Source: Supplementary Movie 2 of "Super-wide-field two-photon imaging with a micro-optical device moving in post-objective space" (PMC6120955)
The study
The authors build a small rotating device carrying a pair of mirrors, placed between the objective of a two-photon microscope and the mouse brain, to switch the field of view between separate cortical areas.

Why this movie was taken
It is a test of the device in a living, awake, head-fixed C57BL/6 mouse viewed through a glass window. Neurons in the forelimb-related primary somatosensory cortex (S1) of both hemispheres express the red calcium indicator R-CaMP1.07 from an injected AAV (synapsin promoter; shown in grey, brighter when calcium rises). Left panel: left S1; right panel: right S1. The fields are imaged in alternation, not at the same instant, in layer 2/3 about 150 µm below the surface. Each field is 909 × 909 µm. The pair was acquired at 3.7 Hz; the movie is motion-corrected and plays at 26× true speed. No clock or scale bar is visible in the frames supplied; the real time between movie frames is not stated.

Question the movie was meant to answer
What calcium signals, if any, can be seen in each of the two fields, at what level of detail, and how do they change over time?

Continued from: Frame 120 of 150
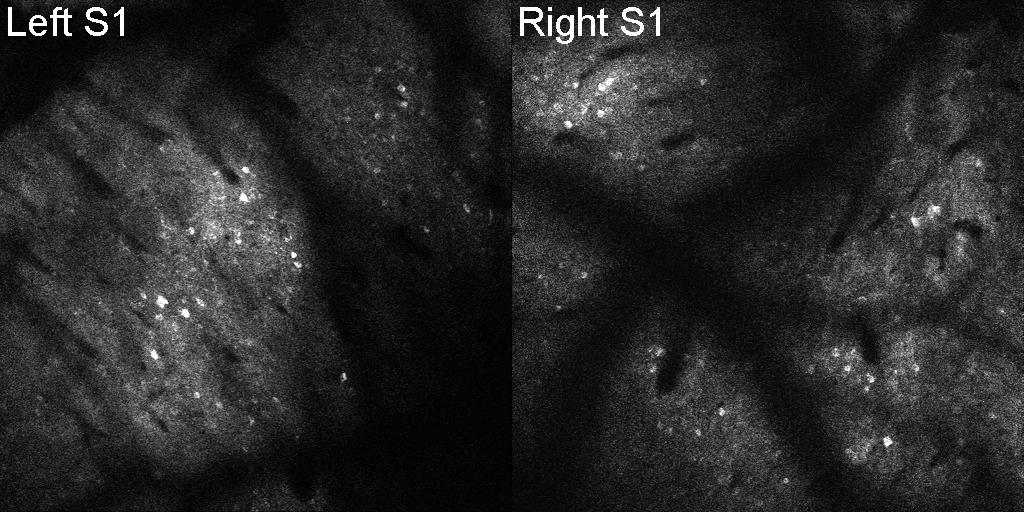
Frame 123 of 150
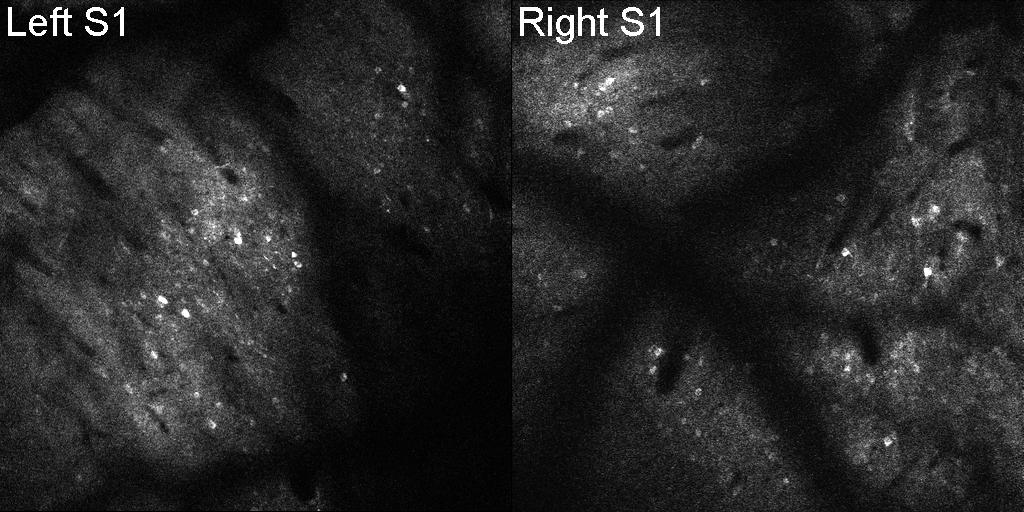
Both fields now sample a displaced plane, and the neurons in it keep changing while that plane holds. Vessel outlines settle near their new form in left S1 and go on drifting a little in right S1. The long-process neuron stays out of view, and most newly entered cells stay bright; one of them now lies beside the upper of the two neighbours that intensified at 77, whose original lower partner has faded. A fine process appears beside the upper left vessel at 123 without an obvious bright soma.

With left vessels steady, changes inside this plane are more likely activity. The newly entered soma beside the upper vessel dims over 121–123, as does a bright soma near it. A left soma below that pair brightens over 121–122 and stays intense, and another near the field's lower edge rises by 123, while the soma below the neighbours begins to dim.

In right S1, two somata on the side of the lateral pair emerge by 122 and are bright at 123, while that pair stays lit. The dense cluster's lower-edge soma and an isolated soma across the vessels fade by 122. Because the right plane is still drifting, these right changes could mix firing with focus.

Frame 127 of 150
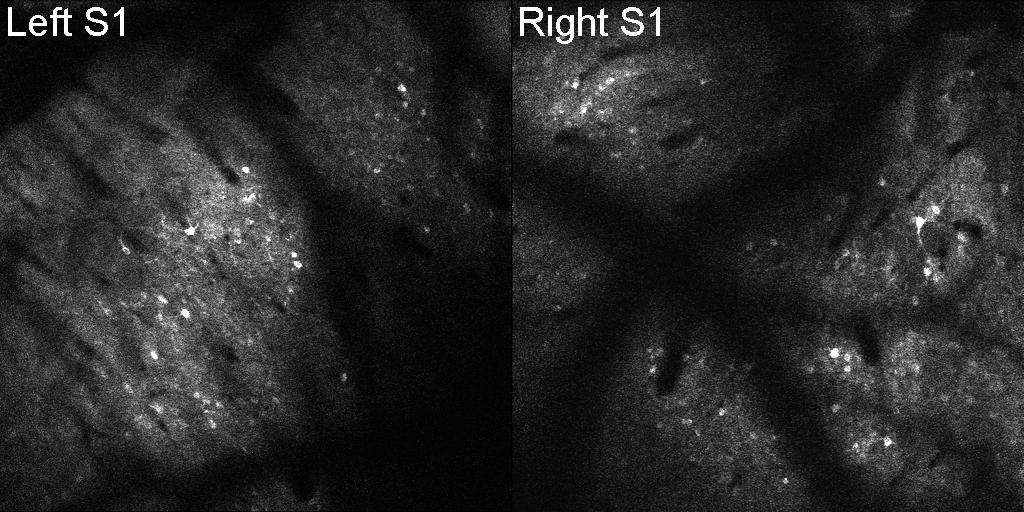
Neurons in both hemispheres light up along with their processes, still seen in the displaced plane, probably through new firing plus a little further drift in depth. In left S1, a soma with several short, probably dendritic, processes is faint at 124, intense by 125 and still lit at 127. A cell with one process and another soma beside a vessel also emerge over 124–125. Left vessel outlines move further from their original form over 123–125, so some of these cells may have entered focus. Opposite changes fit firing better: the soma that had been intense since 121–122 fades from 125, while the one below the two neighbouring bright somata flares again at 127.

In right S1, where vessel outlines are almost settled, one lateral soma intensifies at 125 and reveals a long, curved process that remains visible, consistent with calcium rising throughout the cell. Across the vessel, a soma in the scattered group strengthens over 126–127. An emergent soma from 123 loses its signal by 124, and the dense cluster's bright structure weakens as neighbouring somata stand out at 127, suggesting another local handover.

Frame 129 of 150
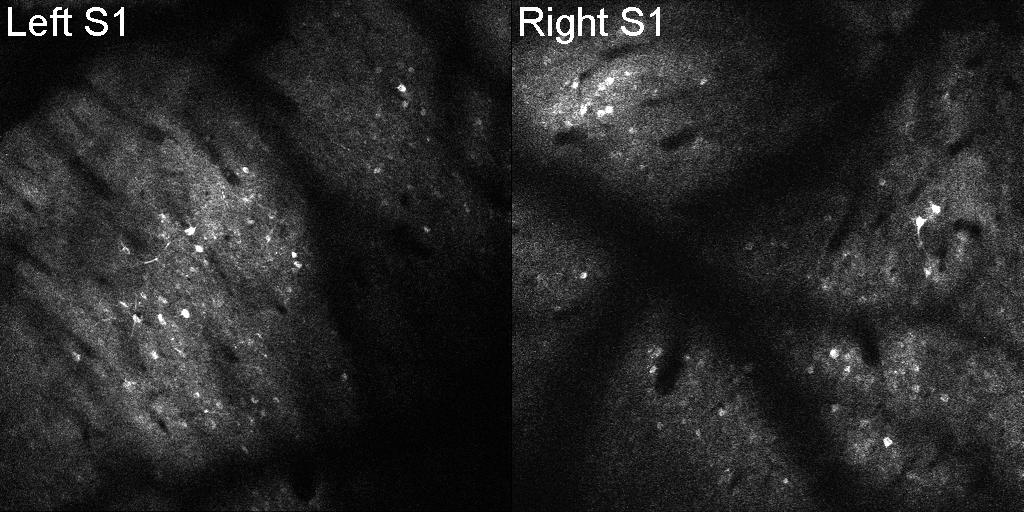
Calcium rises in new members of the dense right S1 cluster, and the order of changes favours renewed firing. One soma there is ring-shaped at 128, as expected with little indicator in the nucleus, and by 129 it and an adjoining soma are intense. A soma nearer the cluster's edge peaks at 128 and is already weaker, while across the large vessel an isolated soma flares only at 129. Nearby vessel outlines change little, so local drive recruiting cells one after another is more likely than a depth shift. The lateral soma keeps its curved process lit, but the soma near the process's far end dims. In the scattered group, one soma stays intense as its neighbours fade.

In left S1, a soma beside the multi-process neuron lights at 128 and persists. A curved neurite without an obvious bright soma also appears, as do somata with short processes farther down, while cells near the lower edge dim. These could reflect firing, but neurites emerging together leave a focal shift possible.

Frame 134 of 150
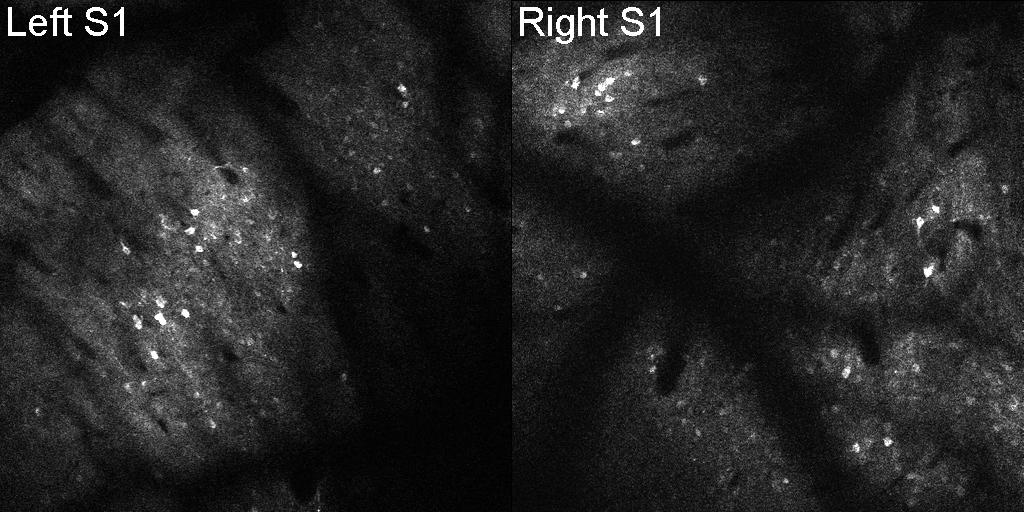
Firing moves between neighbouring cells in both hemispheres while the displaced plane holds, until the plane begins to return at 134. In right S1, the soma at the far end of the curved process, dim at 129, becomes intense by 131 and stays lit; the lateral soma remains bright but its process shortens and is nearly lost by 134. In the dense cluster, the upper chain regains signal from 131 and two outlying somata join at 133. In the scattered group, the long-bright soma dims as a neighbour emerges at 133, and another near the vessel brightens at 134. These opposite changes fit calcium rising and clearing in separate cells.

In left S1, a branched cell lights with its processes at 131–132, and a tapered soma beside a vessel peaks at 132–133. Two other somata fade during 131–132 and return at 133; vessel outlines stay constant through this, so their calcium probably fell and rose again. At 134 vessel outlines in both fields start back toward their earlier form, and the soma that flares among its neighbours there is one of the pair seen before the displacement, so refocusing may explain it as well as firing.

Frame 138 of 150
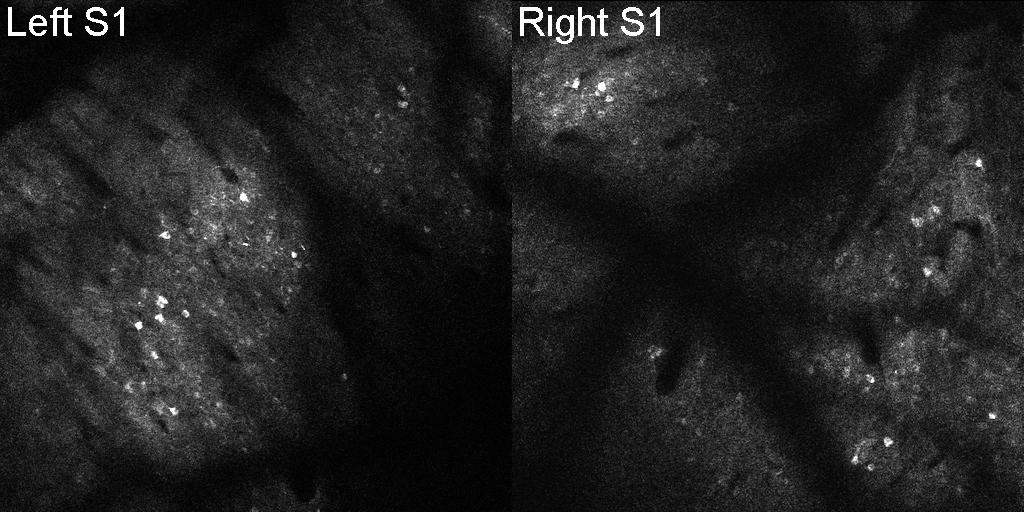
The imaging plane returns most of the way toward its earlier depth in both hemispheres over frames 134–138, so much of the turnover here is change of view. Vessel outlines move back together in the two fields, and cells visible only during the displacement leave together: in left S1 a trio of bright somata, a pair member at the patch edge, the soma above the bright pair and the one by the vessel. Neurons known from before reappear: the branched neuron with its process by 135, the two neighbours that intensified at 77, and in right S1 a soma high in the lateral patch at 137. The opposite changes of trio and neighbour therefore fit refocusing better than local drive moving between cells.

Some events may still be firing. In left S1 a soma below the vessel ignites at 137 amid short, probably dendritic, processes, and one in the lower group becomes intense at 137 while close neighbours stay bright. In right S1 an isolated soma appears only at 138, and below the lateral patch a cell brightens with branched processes at 137. The dense cluster shrinks from many bright somata at 135 to a few by 138, and the brightest lateral soma dims from 135; both could combine lost focus with falling calcium.

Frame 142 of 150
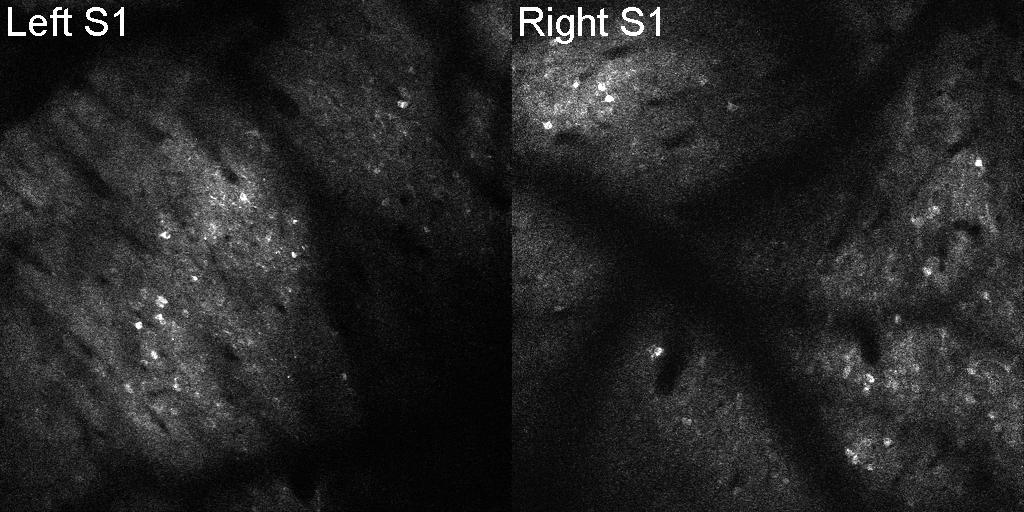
Firing in the dense right S1 cluster passes between close neighbours. A soma with a short process weakens after 139, while one near its steadily bright neighbour rises again over 140–141 and stays lit; at 142 another ignites beside the vessel at the cluster's lower edge. The staggered order, with vessel outlines now changing little, fits separate spiking and calcium clearance better than refocusing.

Elsewhere in right S1, a soma beside the large vessel flares with a short process at 139, weakens at 140 and is lost by 141, a brief transient. Across that vessel, an isolated soma strengthens from 139–140. Several lateral somata dim together at 140 and partly recover by 142, with fine neurites showing at 141, so a small depth shift may contribute there.

Left S1 quietens: the soma that ignited at 137 dims by 140, and one lower soma fades, while the glow around them persists, probably from unresolved neurites. Across the large vessel, the soma that entered above the bright pair during the displacement is lost by 141 as the plane finishes settling, while the pair's lower member dims and then brightens again at 142; only the second change is good evidence of activity. Vessel outlines stop short of their original form, so the fields are close to, but not exactly at, the first plane.

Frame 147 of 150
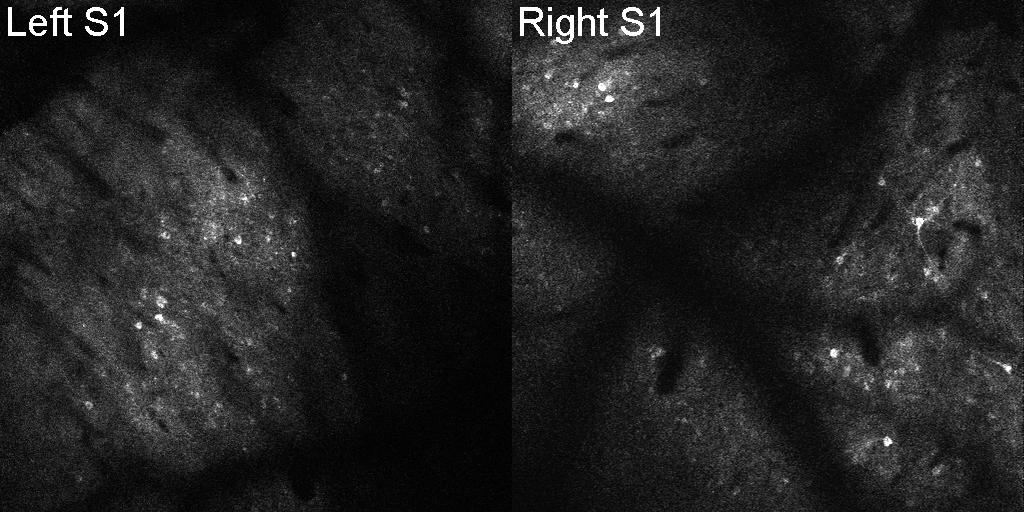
A neuron in the lateral patch of right S1 fires again, probably the cell whose curved process lit around 125–129. Its soma and long process brighten abruptly at 147, with calcium rising along the whole visible length within about one frame, as expected if spikes invade a dendrite. A second neurite, near the field's edge, emerges at 146 and persists. Across the vessel, one soma intensifies over 146–147 and another flares at 147 as their neighbours dim. In the dense cluster, the lower-edge soma that ignited at 142 stays bright at 143 and declines over 144–147, while two upper somata and the surrounding glow strengthen at 145, another local handover. The isolated soma across the large vessel declines from 144.

Left S1 stays quieter apart from a brief rise at 145, when scattered cells and the diffuse glow brighten for about one frame. Right S1 shows no matching surge, and few of these left cells belong to the earlier joint bouts, so this looks like a local event. Two lower somata fade by 145 while the trio above persists, and one soma in the upper patch appears only at 147. Vessel outlines change little.

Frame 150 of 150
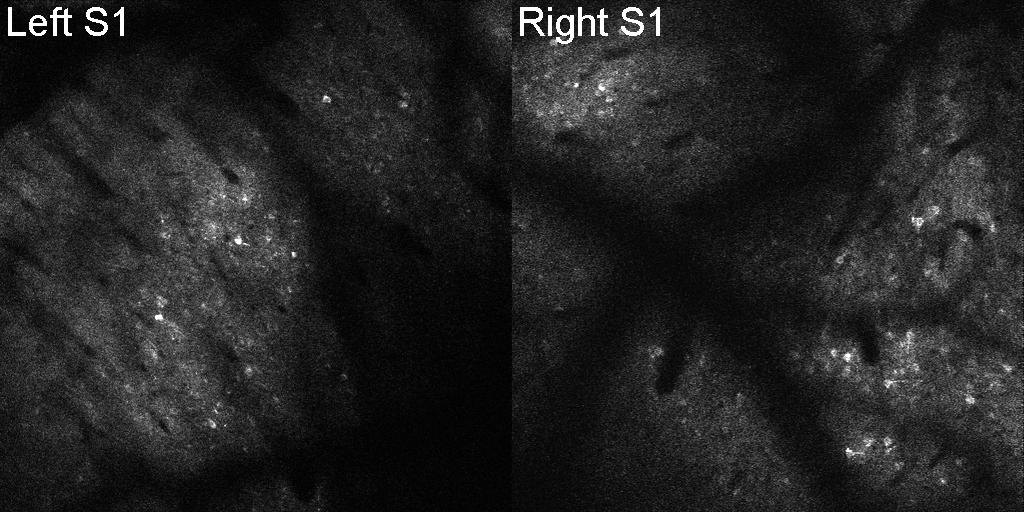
A fresh subset of right S1 neurons takes over firing as the cell with the curved process falls silent. Its process loses signal from the far end at 148, is a stub at 149 and has gone by 150, while the soma dims to a ring, as expected with little indicator in the nucleus. Thin dendrites are known to clear calcium faster than somata, though a slight tilt in depth could also shorten the process. The neurite and soma near the field's edge fade too.

In the scattered group, the bright soma weakens as its neighbour beside the vessel flares at 150. Below, a soma with a short process ignites at 149 and strengthens as the cell beside it dims. With vessel outlines nearly unchanged, separate spiking fits best. The dense cluster quietens.

In left S1, the trio is reduced to one bright soma, a lower soma lights at 149, and one across the large vessel flares at 150. The movie ends with cell-by-cell, sometimes neurite-level, transients in both hemispheres and no joint bout under way.

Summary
Layer 2/3 neurons in forelimb S1 integrate touch and limb-position input, local excitation and inhibition, and brain-state signals. Firing admits calcium that brightens R-CaMP1.07, and clearance dims it. Small, changing sets of neurons carry the activity in both hemispheres, with mostly scattered transients early on (frames 1–39). On top of this, four joint bouts rise and fall within a few frames in both fields, peaking near 46, 62, 87 and 109, with shared lows around 74 and 92–94. The later bouts recruit overlapping cells: often half or more of the sites rising in one also rise in another, far above the overlap at unrelated frames. No bout recruits a whole field. Between 118 and 121 the tissue shifts relative to the imaging plane in both fields together; a different set of cells is seen until the plane returns most of the way over 134–138. Within the displaced plane, and again from 139 to 150, cells brighten and dim separately.

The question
Largely answered. Both fields contain calcium signals resolved to single somata, with processes visible in some cells (left: 1, 85, 105; right: 97, 125–129, 147). Neurons brighten and dim over one to several frames, often repeatedly. The best evidence of activity is opposite or staggered change in neighbours while vessels stay unchanged (44–49, 85–89, 147–150). Over frames 1–114 the number of active cells in the two fields is correlated (r about 0.6; at most about 0.2 when one field is shifted in time). Appearances and losses at 118–121 and 134–138 are mainly focal and should not be read as firing. The movie does not resolve spikes or identify cell types, and alternating acquisition without behaviour leaves fine interhemispheric timing and its cause unknown.

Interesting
1. The joint bouts recur in both hemispheres and re-recruit overlapping cells. A movement or arousal signal reaching both areas could explain this; slow shared input is likelier than a purely callosal route, since callosal axons in mouse S1 end mainly near the S2 border [PMC7959694]. Confidence is high for the coincidence, low for its cause. Pupil and forelimb tracking, then callosal silencing, would test it.

2. Both fields change depth together at 118–121 and back by 138. Movement of the brain against the objective, perhaps with a change of posture, could do this; lateral motion correction cannot remove it. Confidence is high for the shared shift, low for its source. A calcium-insensitive structural marker with a reference stack would measure its size and show which later changes are firing.

3. The right neuron's process brightens with its soma at 147, then loses signal from its far end over 148–150. Spikes invading a dendrite, followed by faster clearance in thin branches, could explain this. Confidence is moderate: vessels are nearly steady, but a slight tilt could still shorten the process. Fast multi-plane imaging with targeted electrical recording would test it.

